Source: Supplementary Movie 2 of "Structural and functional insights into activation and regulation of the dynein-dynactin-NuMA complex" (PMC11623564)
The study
The authors use purified proteins, cryo-electron microscopy and live cell imaging to study how human NuMA, a mitotic protein, works with the motor dynein, its cofactor dynactin and microtubules.

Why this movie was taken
It compares full-length NuMA with versions whose C-terminal phosphorylation sites are changed to aspartate to mimic phosphorylation. There are no cells. Dynein, dynactin, NuMA (DDN) and Lis1 are imaged by single-colour TIRF on surface-immobilised microtubules, which are unlabelled and therefore not visible. White spots are NuMA-mNeonGreen; dynein is not shown. Panels: top left, unmutated full-length (FL); top right, T2055D (CDK1 site); bottom left, S1969D (Aurora A site); bottom right, 3StoD (S1969D, S1991D and S2047D, Aurora A sites). Exposure is 200 ms per frame, 200 frames; the printed clock runs from 00:00 to 00:39 (about 40 s). Scale bars 5 µm.

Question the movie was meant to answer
How do NuMA spots behave on microtubules in each condition, and does mimicking phosphorylation make any difference to their movement?

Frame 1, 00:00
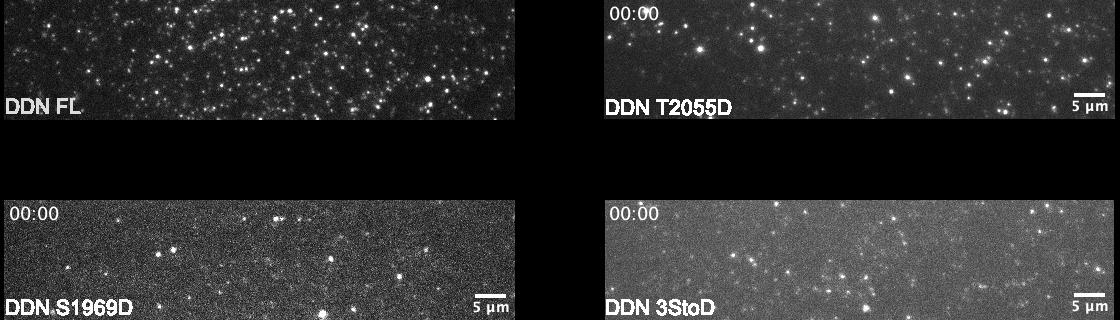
NuMA is a long coiled-coil dimer that works in mitosis, helping dynein focus microtubule minus ends at spindle poles and pull on astral microtubules from the cell cortex. Its N-terminal region can act as an activating adaptor, joining dynein to dynactin so that the motor walks processively toward the minus end, while Lis1 helps dynein leave its closed, inactive form. Its C-terminal region binds microtubules directly and carries the mitotic phosphorylation sites. Full-length NuMA may therefore hold itself inactive until kinases release it. The experiment tests this by putting aspartate at the CDK1 or Aurora A sites, with directed runs as the readout of active transport.

At time zero NuMA-mNeonGreen is already at the surface in all four conditions, as discrete spots that probably sit largely on the unseen microtubules; some unmutated spots lie in short rows, which fits a shared track. Unmutated NuMA is the most crowded, T2055D is sparser, and S1969D and 3StoD show fewer bright spots over a noisier background, so density and brightness are not safely comparable. The brightest spots are probably several NuMA molecules together. Binding alone does not reveal motor engagement, because NuMA can hold microtubules without dynein, and a single frame cannot show movement.

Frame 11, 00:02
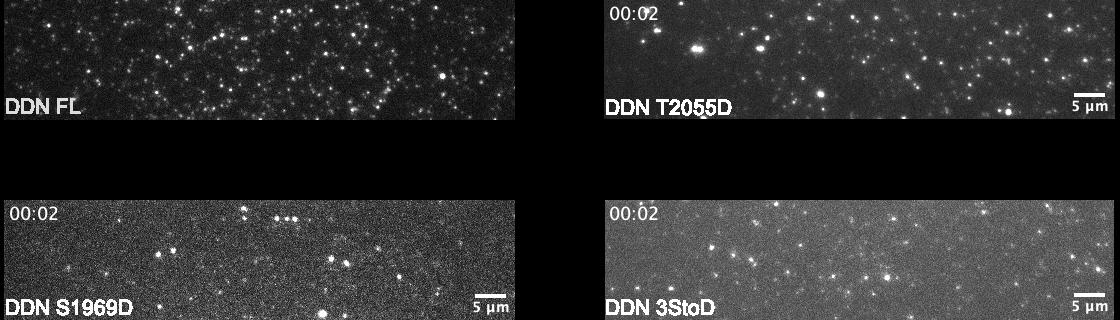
NuMA complexes already move one way along straight or gently curved paths, which fits dynein transport better than diffusion on the lattice. In the S1969D row a bright complex leaves a fixed neighbour and advances about 2 µm at roughly 1 µm/s, close to the 1.2–1.9 µm/s reported for human dynein in cells and with purified NuMA (PMC13016606, PMC11812572). In T2055D one complex runs about 12 µm in two seconds without reversing, and a 3StoD complex sets off along a curved path. These two move at 4–6 µm/s, faster than published dynein, so the motor is inferred from the one-way motion and not from the speed.

Some movement is not transport. A bright S1969D complex beside a stationary one wanders sideways as well as back and forth and repeatedly vanishes, probably an assembly loose in solution near the surface.

Most unmutated spots hold their places, but two bright ones each move 2–3 µm in about a second, so mobility does not require a phosphomimetic.

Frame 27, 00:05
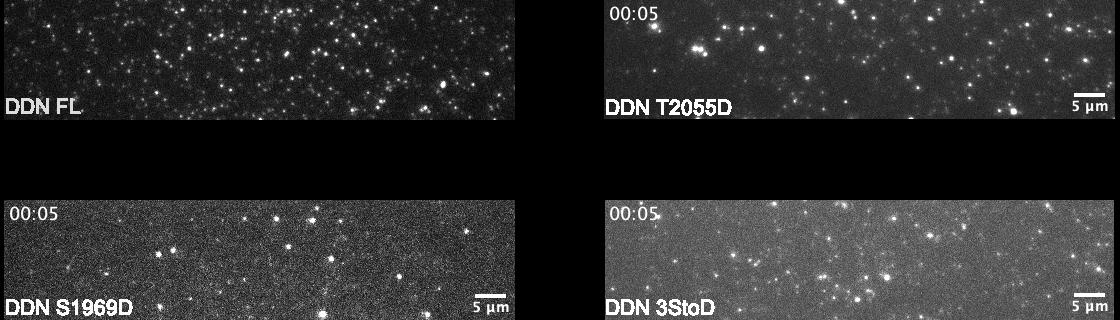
Directed runs now repeat along the same tracks, the pattern expected of a minus-end-directed motor. In T2055D three complexes follow one line in the same direction within about three seconds, each covering 10–16 µm, while another runs about 6 µm the opposite way on a neighbouring track. Opposite directions at the same moment fit microtubules of opposite polarity and rule out a single flow or stage drift. A 3StoD complex covers about 13 µm along a curved path and pauses, and a dimmer one then continues along the same line.

In the S1969D row the trailing complex advances several micrometres at 1–2 µm/s and catches its slowing partner, a rate close to published dynein. The fastest T2055D and 3StoD runs, 7–12 µm/s by the printed clock, are several times faster, and nothing here explains why.

One unmutated complex moves about 4 µm in 1.4 seconds, but most unmutated NuMA stays put. Transport is therefore visible in every condition, with few examples in unmutated NuMA.

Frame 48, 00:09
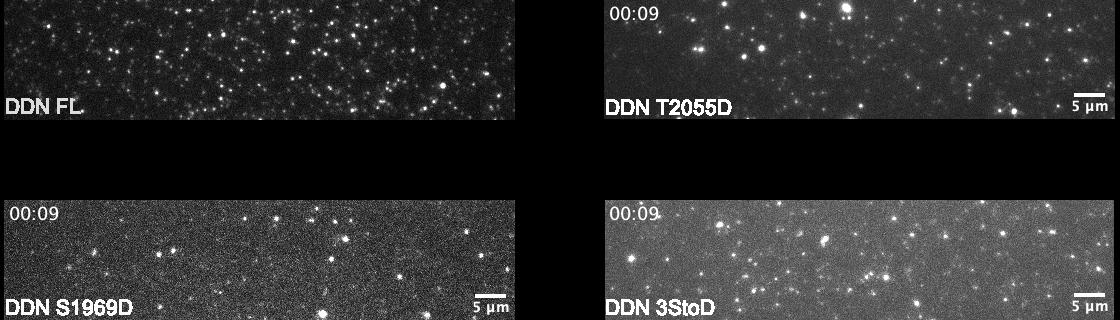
NuMA complexes in 3StoD now stream one after another along a single curved track, all in the same direction, with the longest traced for over 10 µm in this interval. Another 3StoD complex runs 10 µm the other way on a separate track. Random diffusion would give reversals along each line, and flow would give one direction everywhere, so motor-driven movement on differently oriented microtubules is the best explanation. Rates of about 5–10 µm/s still exceed published dynein.

In the S1969D row one complex separates from the slowed pair, advances about 4 µm at nearly 2 µm/s and stops, leaving a dimmer NuMA spot behind. Another ahead of it has also stopped. They hold about 2.4 µm apart, so they cannot both have reached one microtubule end. Run, pause and hold at this rate is typical of dynein that is sometimes tethered, perhaps by NuMA's own microtubule-binding region.

A bright 3StoD assembly loops out and back, and a large T2055D assembly wanders and changes shape; these are probably loosely held. Most unmutated NuMA remains fixed.

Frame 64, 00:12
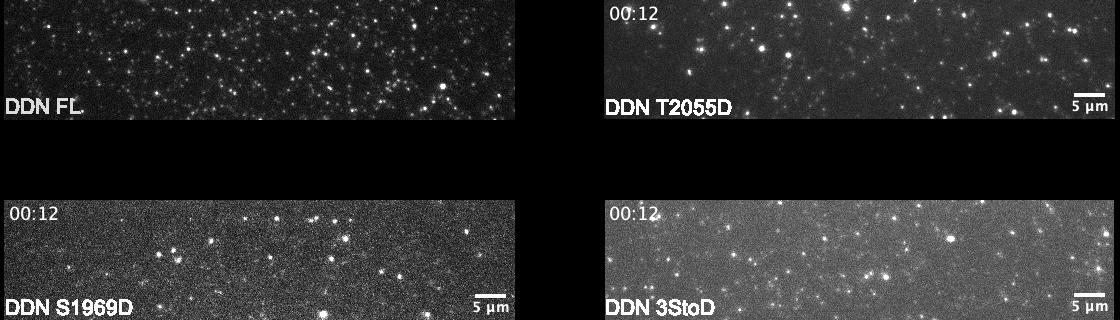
Sustained one-way transport now appears in all four conditions, including unmutated NuMA. An unmutated complex leaves a fixed one, walks about 3.5 µm in 2.5 seconds and stops beside another, at a rate dynein is known to reach. One such run shows that full-length NuMA is not fully inactive. Another group also found that unmutated full-length NuMA activates purified dynein with dynactin and Lis1 (PMC11812572).

In T2055D a complex covers about 7 µm at roughly 2 µm/s, and others descend an oblique track at up to 9 µm/s. A 3StoD complex completes about 23 µm along the curved track in 4.4 seconds. In S1969D two complexes leave the field along one oblique line, one at about 1 µm/s and the other near 4 µm/s.

A different, closely spaced S1969D pair has held its place since 00:00, and a third complex lands beside it. That pair has shown no movement, so it is either stuck to the surface or held by static binding, and says nothing about a paused motor. Most unmutated NuMA stays fixed.

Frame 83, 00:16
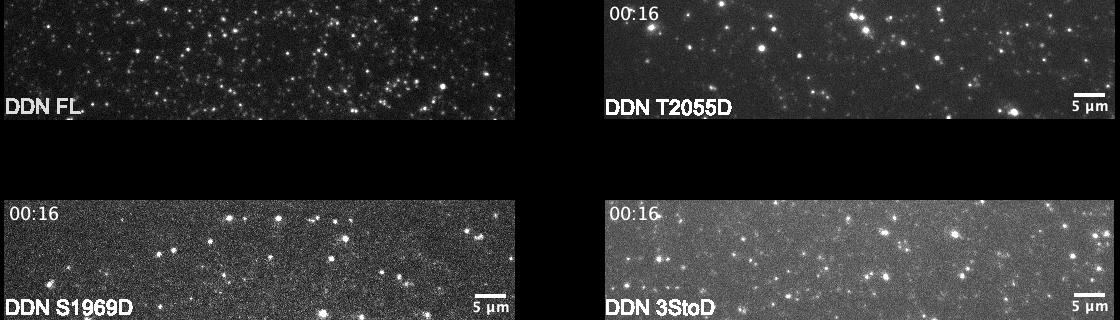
A paused NuMA complex in 3StoD restarts and resumes the direction it used before. After about four seconds at rest it moves roughly 4 µm one way and stops against a brighter NuMA spot, which had come along the same line moments earlier at over 5 µm/s. Other complexes have already travelled past this site, so the stop is probably caused by the bound neighbour and not by the microtubule end. Repeated stops with restarts in the same sense favour a motor with pauses over free diffusion.

In T2055D several complexes descend the oblique track in succession, and two neighbours on another track each advance about 4 µm at just over 2 µm/s, close to published dynein. A further T2055D complex covers 11 µm in the opposite direction on a third track.

In S1969D the third complex beside the stationary pair is gone by the next frame, a very brief encounter, while another follows the oblique line out of the field at about 2 µm/s. Unmutated NuMA shows no clear run in this interval and stays bound in place.

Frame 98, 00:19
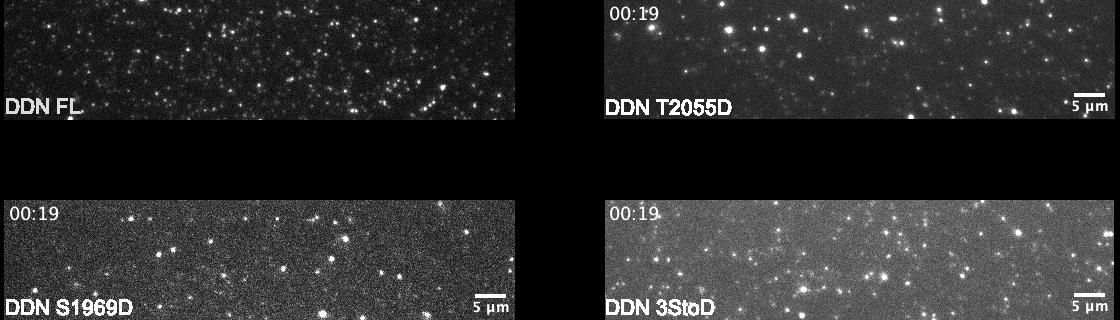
Bright NuMA assemblies in T2055D now follow one microtubule and turn onto another, as motors can do where tracks cross. Two come down the oblique path one behind the other; the first turns onto a second track and the other continues a little farther before turning onto a third. Both then run steadily the same way at about 4 µm/s. A loose aggregate drifting in solution would not keep to such lines.

In 3StoD a very bright assembly travels more than 10 µm along the curved track at about 4 µm/s without reversing, and a dimmer complex follows it on the same line at about 3 µm/s. Elsewhere 3StoD complexes run the opposite way, and neighbouring spots stay fixed, so neither drift nor a shared flow explains the movement. These speeds are above those usually reported for dynein.

An S1969D complex advances a few micrometres to a fixed neighbour, stalls beside it for about a second, then disappears, probably by detaching. Unmutated NuMA remains static.

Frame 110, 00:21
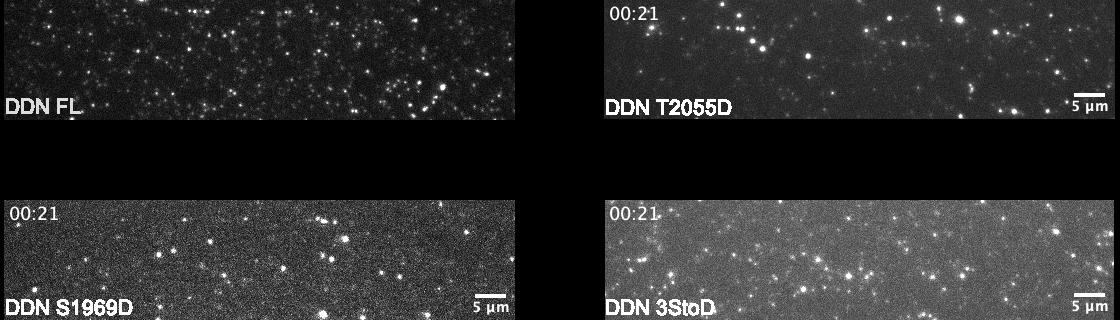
NuMA complexes that had been bound for many seconds now start to run, so static binding and motor transport can be states of the same complex. In 3StoD a very bright assembly fixed since early in the movie sets off, slowly at first and then faster, and passes dimmer complexes that keep their places. Another follows the same way behind it at nearly 6 µm/s, while complexes on the curved track move the opposite way. In S1969D the long-fixed neighbour in the row departs and covers about 8 µm at 3–4 µm/s, in the direction of every earlier run on that row.

The two T2055D assemblies keep their steady one-way pace on parallel tracks, passing slower complexes. Running past a bound obstacle suggests either a detour around the lattice or a neighbouring microtubule.

In unmutated NuMA two complexes start along one oblique line in the same direction at 1.5–2 µm/s, a rate typical of dynein. Most unmutated spots remain fixed, but the few that move do so like the mutants.

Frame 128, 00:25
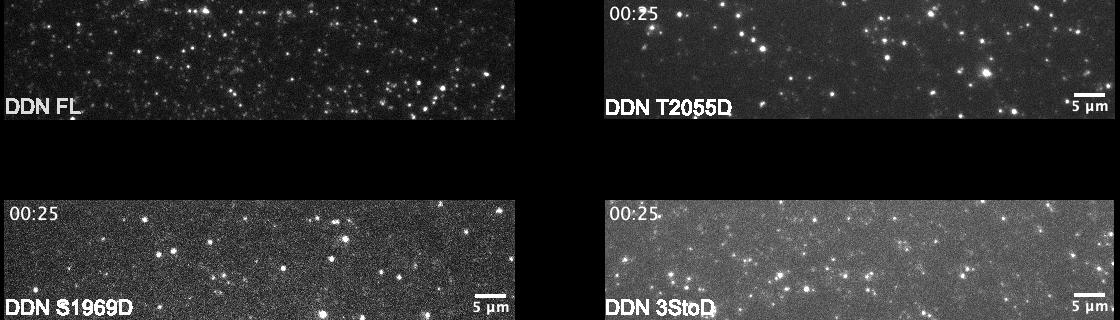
Transport now runs in opposite directions on different T2055D tracks at the same moment. One complex starts slowly, then keeps a steady pace of about 4 µm/s for 10 µm. Others on neighbouring tracks run the opposite way for 10–20 µm. Each track keeps its own direction, as expected if each microtubule has its own polarity. The largest T2055D assembly does not simply appear from solution: it runs in over about 10 µm and halts where several tracks come together, then holds. Speeds of 4–11 µm/s remain above published dynein.

In 3StoD two complexes run along one track in the same direction, one covering about 20 µm at nearly 6 µm/s and the other moving at under 3 µm/s. Different rates on one lattice also argue against flow.

Unmutated NuMA gives its clearest transport so far. Two complexes on separate oblique lines move steadily for about 5 µm each at close to 1.4 µm/s, within the range known for dynein. In S1969D one complex in the row creeps forward at under 1 µm/s, while the separate stationary pair stays fixed. The mutants still move far more often.

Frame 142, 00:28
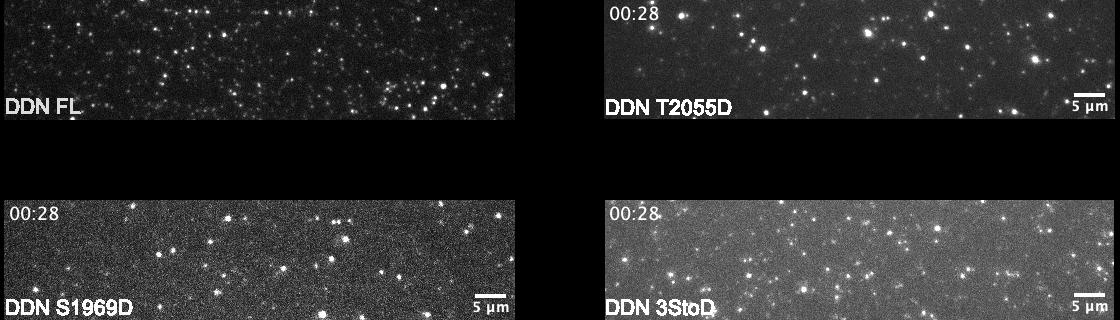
A T2055D assembly switches microtubules. The largest one holds for over a second where tracks meet, then turns and runs several micrometres at about 9 µm/s along the track that other complexes have used in that direction, and stops again. Its turn is therefore better explained by a crossing than by partial detachment into solution, although its speed is still unexplained for dynein. Another T2055D complex creeps about 3 µm in roughly three seconds around a bend, near 1 µm/s, within the range reported for dynein and probably on a curved microtubule.

In 3StoD one complex advances about 4.5 µm at nearly 3 µm/s, and others run the same way on separate tracks. In S1969D a complex follows the oblique line again at about 3 µm/s, and another moves quickly along the row in its usual direction.

One unmutated complex moves along a straight row without reversing, about 3 µm at just over 1 µm/s. This looks like a dynein run and not exchange between sites. Most unmutated NuMA stays bound, so the phosphomimetics differ mainly in how often complexes run.

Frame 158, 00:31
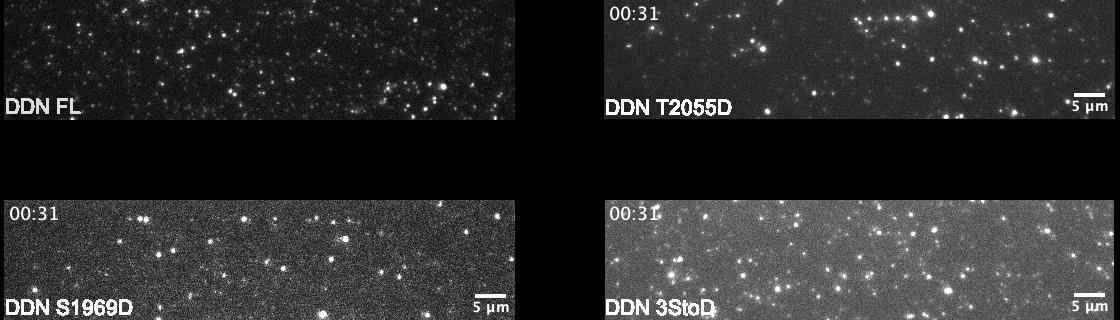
NuMA complexes in T2055D line up along one straight path about 11 µm long, and other complexes run along the same line, which confirms a shared microtubule. The bright complex that stays put is at the trailing end, while complexes move away from the opposite end, one of them creeping at about 1 µm/s and another covering 15 µm or so. This is therefore a busy stretch of lattice and not a queue at the minus end.

In 3StoD successive assemblies follow the curved track in its usual direction at 3–7 µm/s, and another covers about 12 µm the opposite way on a separate track. One bright 3StoD assembly jumps about 6 µm and then creeps back, an exception that suggests loose binding or diffusion.

In the S1969D row a new complex enters and covers about 5 µm in 1.2 seconds, passing a fixed neighbour.

Unmutated NuMA now shows several runs together. The complex on the straight row continues about 7 µm farther to leave the field, and another finishes a path of about 9 µm at 1 µm/s. Full-length NuMA can therefore be carried, though few complexes are.

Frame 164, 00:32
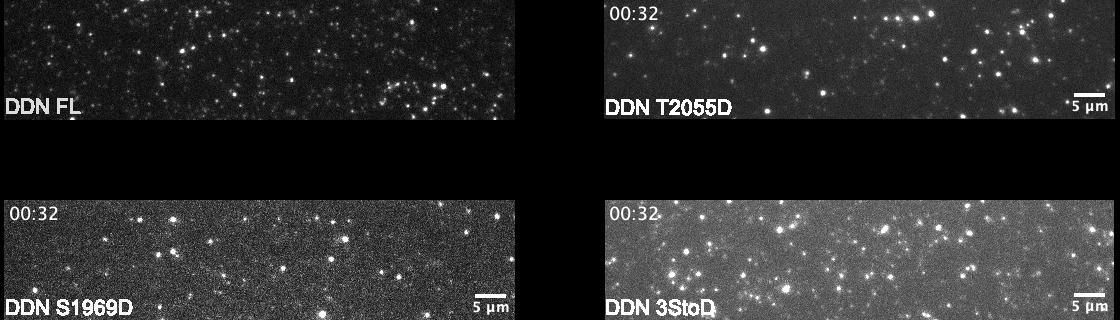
Opposing transport continues in 3StoD, where bright assemblies run in opposite senses on separate tracks at the same time, each following the direction already set for its track. The faster one covers about 9 µm in 1.2 seconds and passes close beside another that barely moves. At over 7 µm/s this is far above published dynein rates, but a smooth one-way path that repeats earlier ones is not what sliding or drift would produce.

In S1969D the complex that entered the row moves about 3.5 µm farther at 3 µm/s, with no reversal, while another complex runs about 3 µm the opposite way on a neighbouring track. The two directions exclude drift in this panel too. A T2055D complex creeps about 1 µm at close to 1 µm/s, a dynein-like rate.

The aligned T2055D row loses spots from the leading end, in the direction complexes travel. One unmutated complex is partway along a curved path at about 2 µm/s, while most unmutated NuMA stays bound in place.

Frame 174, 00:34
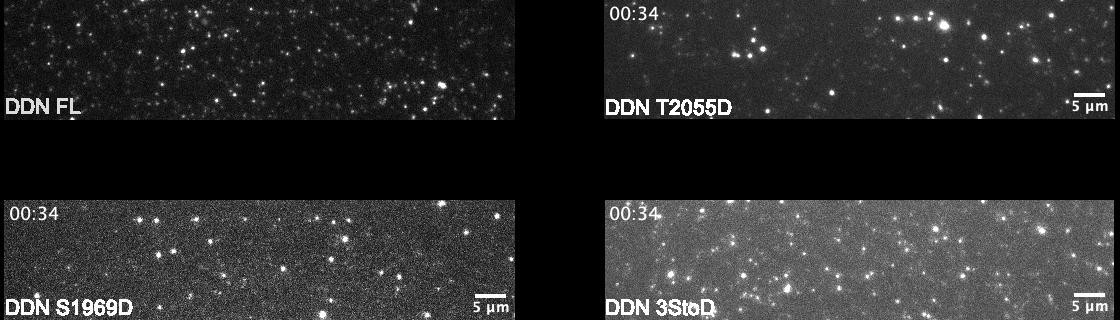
Dynein-like rates now appear in both unmutated and phosphomimetic NuMA. The S1969D complex in the row advances another 3.7 µm over two seconds, just under 2 µm/s, without stopping. One unmutated complex travels about 4 µm along a curved path, also at about 2 µm/s. Both match the speed measured for dynein with purified NuMA at 30 °C (PMC11812572).

In T2055D the largest assembly covers about 12 µm in two seconds, and two complexes near the lower margin go the same way. This is not shared drift: a complex on another T2055D track is moving the opposite way at about 1 µm/s, and a further one runs across these lines. Complexes on microtubules that happen to share polarity would move together in this way.

In 3StoD runs of 6–18 µm continue on tracks of both polarities, while some bright assemblies stay anchored. Most unmutated NuMA remains static. What separates the mutants is the number and length of runs, more than whether a run can occur.

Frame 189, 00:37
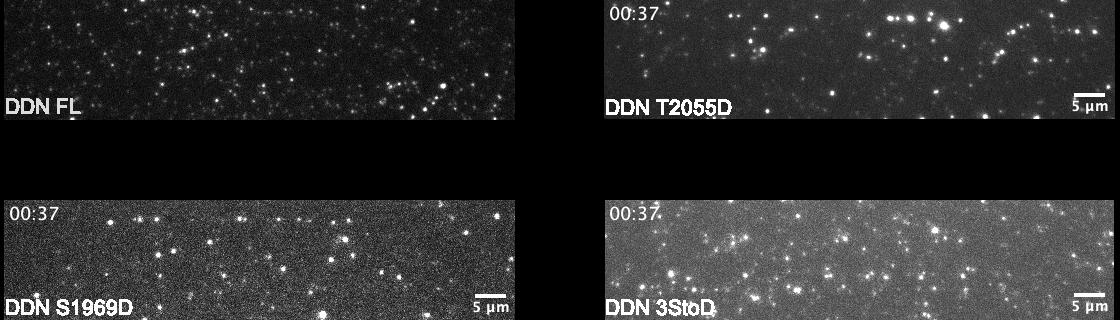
The S1969D complex in the row completes the longest run seen in this panel. It advances about 7 µm in 2.4 seconds and stops beside a fixed complex, making about 20 µm since it entered, in one direction and past several bound neighbours. The average, 3 µm/s, is faster than most reports for dynein, but a single unbroken one-way run of this length is hard to obtain by diffusion. Another complex then enters behind it.

T2055D traffic is heavy. Several complexes run 10–20 µm one way along the track that carries the aligned row, while others run the opposite way on a neighbouring track, at 4–12 µm/s. Two spots in the aligned row brighten, probably as more NuMA joins them. In 3StoD complexes cover 6–16 µm on several tracks while some bright ones stay anchored.

The unmutated complex on the curved path reaches a very bright fixed complex and can no longer be told apart from it. Arrival and retention there would fit a minus end, which NuMA is known to bind (PMC11812572), but the microtubule is not visible. Other unmutated NuMA is largely static.

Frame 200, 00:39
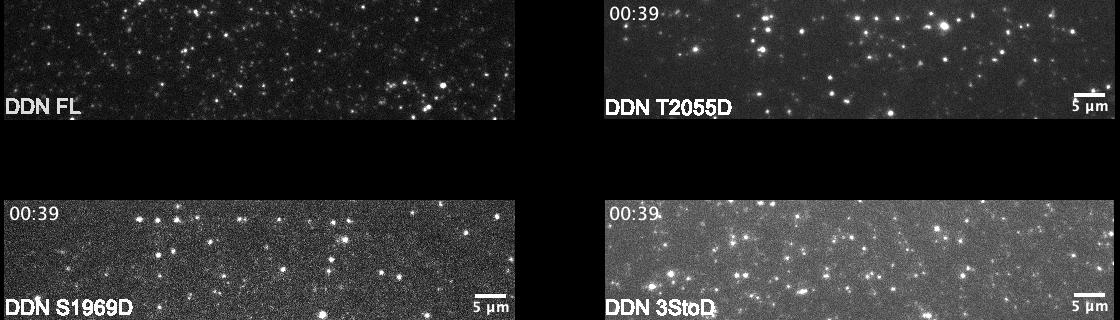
NuMA complexes end the movie in active transport in the phosphomimetics. In T2055D two complexes follow one track in succession at 8–10 µm/s, each covering more than 10 µm in this interval, while several run the opposite way on the next track at 3–9 µm/s. In the S1969D row a trailing complex covers about 12 µm at nearly 5 µm/s, passing two occupied sites, and another advances about 6 µm at just under 3 µm/s to the fixed complexes ahead. All move in the direction used on that row throughout. A 3StoD complex continues about 6 µm along its track, while bright assemblies stay anchored elsewhere. Unmutated NuMA stays largely static, with no clear run in the last two seconds.

Direction that is constant on each track and opposite between tracks is the signature of a motor on polar microtubules, and dynein is the only motor in the mixture. The speeds above 2–3 µm/s are the unexplained part. Proof that dynein drives them would need a dynein-free or ATP-free control and a labelled motor.

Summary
NuMA can bind microtubules through its C-terminal region and, as an adaptor, link dynein to dynactin for minus-end-directed walking. From 00:00 to 00:39 complexes in all conditions make one-way runs, often in a line along the same track. On almost every track all runs share one direction, and neighbouring tracks can carry opposite directions at the same moment, so diffusion, flow and stage drift do not explain them. Unmutated NuMA is mostly static, but some complexes run at 1–2 µm/s, for example at 00:12 and from 00:21 to 00:36. Its spot count falls by about 40%, through unbinding or bleaching. In S1969D every run on the main row goes the same way; one covers about 20 µm from 00:30 to 00:37. 3StoD streams along a curved track from 00:01. T2055D is busiest, with turns at track crossings at 00:17 and 00:27. A few bright assemblies wander or reverse and are probably loosely held. Slow runs match published dynein rates of 1.2–1.9 µm/s (PMC13016606, PMC11812572); many phosphomimetic runs reach 4–12 µm/s by the printed clock, which is unexplained.

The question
The movie answers this largely. Phosphomimetic NuMA makes many more directed runs. Counting straight one-way runs of at least 3 µm by the same rule gives 8 for unmutated, 12 for S1969D, 42 for 3StoD and 67 for T2055D, against about 116, 28, 69 and 63 spots per frame. Unmutated NuMA therefore runs least for the amount bound. Crowding is unlikely to hide its runs, because artificial runs of typical brightness added to each panel were found about equally well. This supports C-terminal autoinhibition that phosphomimicry relieves, but only partly, since unmutated NuMA sometimes runs; another group found purified unmutated NuMA active (PMC11812572). The sites cannot be ranked from one field each with unknown concentration and microtubule number. A dynein-free control, visible microtubules and replicates would be needed.

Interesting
1. Bright spots roughly triple in 3StoD and S1969D while they fall in unmutated NuMA. Arrival by transport or new binding could cause this; clustering is less expected, because Aurora A reduced droplet formation by the NuMA C terminus in vitro (PMC8660824). Confidence is low. Test with mass photometry and brightness analysis at matched concentrations.

2. Many runs are faster than published dynein, with medians near 5 µm/s in T2055D and 3StoD and near 3 µm/s in S1969D. In the companion movie of NuMA fragments lacking the C terminus, one-way runs also have medians near 3 µm/s and reach about 5 µm/s, so part of the excess may come from the assay, its temperature or its calibration. Confidence is moderate that the runs are motor-driven, low for the cause of the speed. Test with a calibrated clock and scale, an ATP titration and a dynein-free control.

3. Complexes can stay bound for many seconds, then run, and stop beside others, as at 00:19 in 3StoD and S1969D. NuMA's own microtubule grip may act as a brake that phosphorylation loosens, which would fit faster NuMA exchange at spindle poles when Aurora A is active (PMC12669695). Confidence is low to moderate. Test with two-colour dynein and NuMA, varied salt, and non-phosphorylatable alanine mutants.

